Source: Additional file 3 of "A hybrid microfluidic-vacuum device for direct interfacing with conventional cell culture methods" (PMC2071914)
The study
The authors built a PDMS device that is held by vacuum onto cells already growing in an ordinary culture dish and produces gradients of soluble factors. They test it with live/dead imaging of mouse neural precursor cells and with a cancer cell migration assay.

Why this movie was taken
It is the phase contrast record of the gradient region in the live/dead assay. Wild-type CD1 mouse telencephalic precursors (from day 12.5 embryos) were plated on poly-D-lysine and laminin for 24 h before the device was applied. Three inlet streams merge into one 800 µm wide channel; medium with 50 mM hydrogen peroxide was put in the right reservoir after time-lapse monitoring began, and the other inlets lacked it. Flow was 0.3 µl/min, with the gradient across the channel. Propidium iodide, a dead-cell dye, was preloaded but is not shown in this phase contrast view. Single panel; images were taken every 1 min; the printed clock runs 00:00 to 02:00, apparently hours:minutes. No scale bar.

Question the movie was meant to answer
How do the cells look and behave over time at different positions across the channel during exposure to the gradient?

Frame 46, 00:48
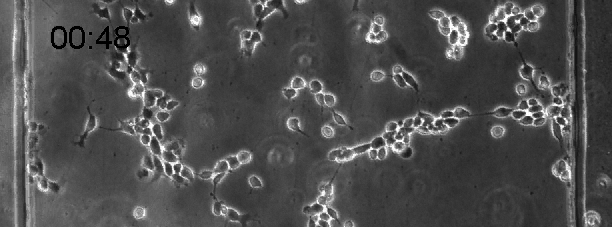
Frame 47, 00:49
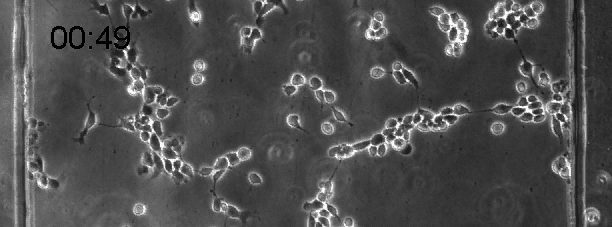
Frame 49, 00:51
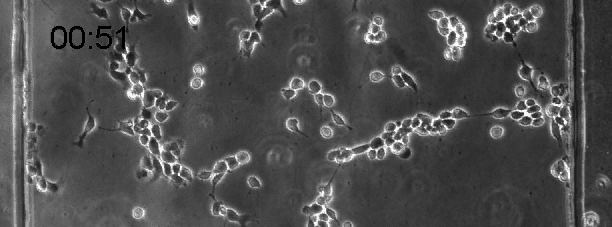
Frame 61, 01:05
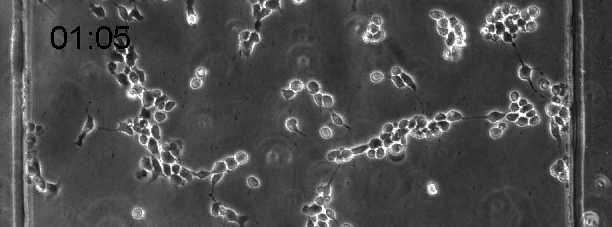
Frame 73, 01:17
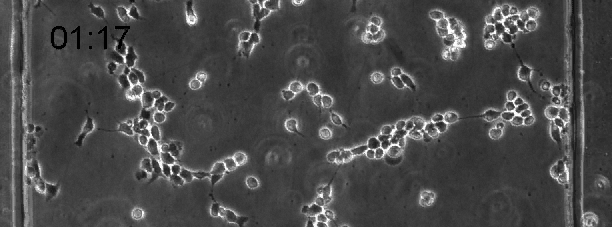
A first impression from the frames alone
Wall cells swell, hold a long stable swollen state, and then one collapses within about a minute. Seen: the large wall cell turns from dark to pale at about 00:44-00:48, stays smooth and swollen for nearly an hour, then becomes small, dark and granular at 01:45-01:46. Its tapered neighbour shortens and becomes pale, rounded and granular by 01:32, but does not collapse by the end. From the notes, propidium iodide enters the first cell only at about 01:49. Inference: the cell may pass through discrete states, an early leak to ions and water that still excludes the dye, a long plateau, then rupture. Regulated rupture (for example NINJ1-dependent) and plain mechanical failure could both give the last step. The movie cannot separate them, and the pale change could partly be loss of attachment rather than volume gain.

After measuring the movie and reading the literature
Peroxide-exposed cell collapses just before dye enters
One mouse neural precursor cell next to the peroxide stream rounded up and turned pale, kept its outline and excluded a dead-cell dye for almost an hour, then collapsed between two one-minute frames, with the dye appearing about a minute later; most other dying cells did not show this clear sequence.

One neural precursor touching the peroxide-side wall dies in a clear order. Over about ten frames (f41-50) its dark, spread body rounds and a pale crescent forms beside a darker centre. It then keeps nearly the same outline for about 54 minutes without detectable propidium. Between 01:45 and 01:46 the pale part vanishes in a single frame step and a dark granular remnant is left. The patch changes by 25 grey levels, against a median of 3 elsewhere and 3-8 in its neighbours, so focus or stage movement does not explain it. Dye is first detectable at 01:47 and half-maximal near 01:49. The tapered neighbour rounds and gains granules but neither collapses nor takes dye.

The first reader's timing is good, but "swell" is not shown. As the cell pales, its width falls from 16 to 11.5 pixels; it later creeps to 13 while the interior fades. That is rounding, probably with a bleb, and perhaps slow enlargement. Volume, ion leak and every proposed perturbation are untested and cannot be tested here.

The counts limit the claim. The full sequence is 1 of 13 in-place dye-taking cells in the main movie. Only 2 of 13 have their largest shape step at dye onset, and the second is far from the source with step and dye in the same frame. In the 50 mM channel, 7 of 21 dye spots have their largest step there, more than the roughly 4% expected, but only 3 of 21 look convincing by eye, without the near-hour plateau. In the peroxide-free channels 0 of 5 candidate spots is a new dye-positive attached cell. Other source-side cells fill slowly: a balloon under the central chain takes 24 frames to 80% of its dye while still ballooned, against 4 for the wall cell. A shared set of discrete states is not supported.

The best explanation is ordinary oncotic necrosis ending in membrane rupture. Whether NINJ1 or mechanical failure causes the last step cannot be told. The source paper counts dye-positive cells and shows 0 h and 2 h stills, without a single-cell sequence in the passages and figures examined. The same order is published for ferroptosis, electrical permeabilisation and NINJ1-dependent balloon collapse, and peroxide necrosis is linked to NINJ1. This is a well-timed example of known biology, so interest is low.

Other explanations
(a) Rounding and loss of adhesion alone for the pale step: about 50% as main contributor. For: width 16 -> 11.5 px. Against: asymmetric pale crescent beside a dark body looks like a bleb. 
(b) Regulated rupture such as NINJ1-dependent, and (c) plain osmotic/mechanical failure: cannot be separated; no perturbation. 
(d) One discrete-state path for all cells: disfavoured. In the main movie 11 of 13 in-place cells lack a largest step at dye onset; the balloon at (393,153) takes 24 frames from dye onset to 80% while still ballooned, (548,85) takes 18 and (453,36) 14, against 4 for the wall cell. (548,85) is intermediate: a large step 3 frames before dye, then slow filling. 
(e) Focus, drift, splice: excluded for the collapse. 
(f) Dead cell drifting in: true for 4 dropped spots, including (365,22) and (500,124) which also give large steps; excluded for the wall cell, whose dye rises in place.

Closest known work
Nearest: PMC8167089 (opened, passages). Cells in ferroptosis round, form a single swelling bleb, then lose membrane integrity; single-cell timing gives calcium, rounding, then propidium. Same order; differs in trigger, cells and direct calcium imaging. 
PMC3720895 (opened, passages): electrically permeabilised U937 cells swell and bleb without propidium entry, then "shrunk abruptly" with staining; sucrose prevents it. Same order; differs in trigger and measured diameter. 
PMC10987646 (opened, passages): ballooning and swelling before NINJ1-dependent dye uptake and balloon collapse in ferroptosis. 
PMC10657445 (opened, passages): NINJ1 promotes permeabilisation in peroxide necrosis of mouse fibroblasts; activated by swelling. 
PMC9754625 (opened, passages): glycine or NINJ1 loss sustains ballooned macrophages. 
PMC3513597 (abstract only): oncosis review. 
Left as new: only the minute-scale timing of one neural precursor at very high peroxide, which is an example, not a new kind of event.

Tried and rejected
Whole-field step detection mostly returned drifting cells, debris and frame jitter, so events were anchored to dye onset and scored against all other windows in the same patch. Two cells first listed as repeats were reassessed: (549,20) has only its third-largest step before dye, so it was dropped from the count; (505,138), first called gradual from a check, shows a pale interior at f64-82, darkening at f83-84 and dye at f86, so it was added. The dark-area measure of the balloon under the chain was unusable. Alignment of the control pair rests on a weak correlation peak (0.39), so matches within clumps are uncertain; main-pair alignment was set by eye. Literature search covered openly licensed titles and abstracts only.

